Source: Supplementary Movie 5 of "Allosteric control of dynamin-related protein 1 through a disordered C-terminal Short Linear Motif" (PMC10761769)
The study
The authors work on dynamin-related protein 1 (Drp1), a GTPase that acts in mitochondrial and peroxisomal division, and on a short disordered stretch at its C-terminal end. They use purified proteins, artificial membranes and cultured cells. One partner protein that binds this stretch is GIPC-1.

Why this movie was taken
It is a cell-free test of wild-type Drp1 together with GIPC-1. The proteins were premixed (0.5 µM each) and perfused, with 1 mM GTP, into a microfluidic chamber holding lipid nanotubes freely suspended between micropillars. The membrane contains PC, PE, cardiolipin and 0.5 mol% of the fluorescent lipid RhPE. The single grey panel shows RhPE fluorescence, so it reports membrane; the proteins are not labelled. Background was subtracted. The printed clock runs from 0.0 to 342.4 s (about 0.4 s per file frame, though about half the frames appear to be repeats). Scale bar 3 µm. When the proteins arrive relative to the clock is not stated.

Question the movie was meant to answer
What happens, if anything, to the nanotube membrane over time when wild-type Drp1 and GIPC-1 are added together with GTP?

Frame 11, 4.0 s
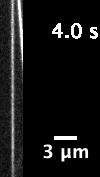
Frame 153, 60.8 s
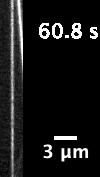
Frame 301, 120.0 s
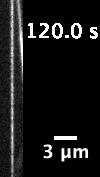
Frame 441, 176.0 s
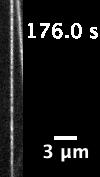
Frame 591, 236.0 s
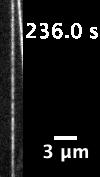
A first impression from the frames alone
A sharp edge of membrane loss runs down the neighbour, slows strongly, and leaves a continuous thinner tube. Seen: the neighbour is bright at 116.8 s. By 120.0 s its upper part is dim and its lower part still bright, and by 136.8 s nearly all of it is dim but unbroken. Earlier measurement put the edge at nearly 4 µm in about a second, then about 0.2 µm/s. The main tube cleared its view more than ten times faster than the late edge. Inference: one strand of a bundle, or one shell of a multilamellar tube, may have broken out of view and retracted along a surviving partner, with friction or protein links slowing it. A shell peeling off would be an unusual partial fission, removing one membrane while leaving continuity. A lipid flow front or tension change is also possible.

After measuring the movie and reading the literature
About half a membrane tube snaps and retracts
In one film, a bright tube beside the one being studied suddenly loses about half of its fluorescent membrane: a gap opens within view, one edge of the lost part runs down the tube while slowing strongly, and a continuous thinner tube is left, as if one of two paired or nested tubes had been cut.

This film was made to show one lipid nanotube being constricted and cut by Drp1 with GIPC-1. Beside it is a brighter tube the paper does not discuss. At about 118 s it loses part of its membrane without breaking completely. Everything below rests on that single event. No protein-free control or labelled protein exists, so whether Drp1 caused it is untested.

The observation holds. A sharp boundary between bright and dim tube stands 2.5 µm down the view at 118.4 s, 7.0 µm at 124.8 s and 9.4 µm by about 136 s, slowing from about 1 to 0.24 µm/s. The tube behind it stays continuous, and the main tube's brightness and position are steady, excluding drift and focus as the cause.

The break did not come from outside the view. At 118.4 s the top row is still bright, rows 5-13 are dim, and brightness resumes below. This is what a cut with two retreating ends would look like, although the upper end is seen in only one frame. A brief earlier dimming near the gap recovered before it opened and is not secure evidence of constriction.

The loss is 42-48% of the signal, whichever time windows are used, with a method checked on clipped simulations. That fits losing one of two membranes. It does not fit two identical ones neatly: the lost part is broader than the survivor. Later brightening is mostly sharpening, but a partial rise in total signal is unexplained.

Two arrangements remain. Two tubes side by side fit the lost part's sideways offset of about 40-70 nm and its greater width. A nested pair would need the survivor to have shifted by about 30 nm, which cannot be excluded. Contact with the survivor could explain why this edge took some 18 s over 9 µm while the lone main tube cleared 23 µm in one or two frames, but the cause of slowing is untested.

None of Movies 1-4 contains another over-bright tube, so repetition is untested; the main tubes of Movies 2-4 vanish completely within a few frames.

The paper plots only the main tube (Fig. 5e); Figs 4 and 5 and Supplementary Figs 8 and 10 show no partial loss. The same laboratory has reported nested tubes breaking one membrane at a time under osmotic stress (PMC10981662). What is left as new is one case with Drp1 and GIPC-1 present, with a resolved, slowing edge. The uncropped recording is the next thing to see.

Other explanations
(1) Constriction, lipid-flow or tension front in one tube, about 12%. For: such a front can slow and push membrane ahead; the lost part is not exactly half and not the same width as the survivor. Against: loss spreading both ways from one place (one frame); an abrupt step; the remainder is even for ~60 s and shows dark bands only after ~190 s, so it was not already a stable scaffold.
(2) Separate tube overlapping only in projection, about 5%. Against: 4 of 4 complete clearings of main tubes (Movies 2-5) took no more than a few frames, this edge took ~18 s.
(3) Focus, drift or display artefact, below 3%: integrated signal drops while the main tube is steady. Focus does explain much of the later peak recovery.
(4) Bleaching, below 1%: a moving edge one or two pixels wide is not bleaching.

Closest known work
Nearest: PMC10981662 (opened). Same kind of pillar assay; double-membrane tubes form stochastically with doubled fluorescence, and under osmotic constriction the two membranes break sequentially, inner presumably first. It discusses, without testing, what Drp1 would do. Same: two-membrane tube losing one while the other survives for a time. Left as new: the event with Drp1, GIPC-1 and GTP present, and a resolved travelling edge that slows about fourfold or more; its figure and movie could not be viewed, so it may show an edge too.
PMC11617631 (opened): theory of double-tube fission; inner tube ruptures and capped ends retract inside the outer. No Drp1 experiment or retraction kinetics in passages read.
PMC6286342 (opened): Drp1 severs membrane tubes; no partial loss in passages read.
PMC5576516, PMC9303997 (abstracts only): friction-driven scission, where scaffolds hinder lipid flow; not a cut end sliding along a partner.

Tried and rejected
Break out of view above: rejected, on one frame with signal above the gap. Refilling to the old level: rejected, though a partial rise remains. Loss of about a third: biased by clipping. Choice of drag law: not possible. Exact halving by two identical tubes: not supported by the widths. Local constriction before the cut: not established. Side by side against nested: not settled. Membrane-conservation count ahead of the edge: unusable, normalisation failed at the crop border.

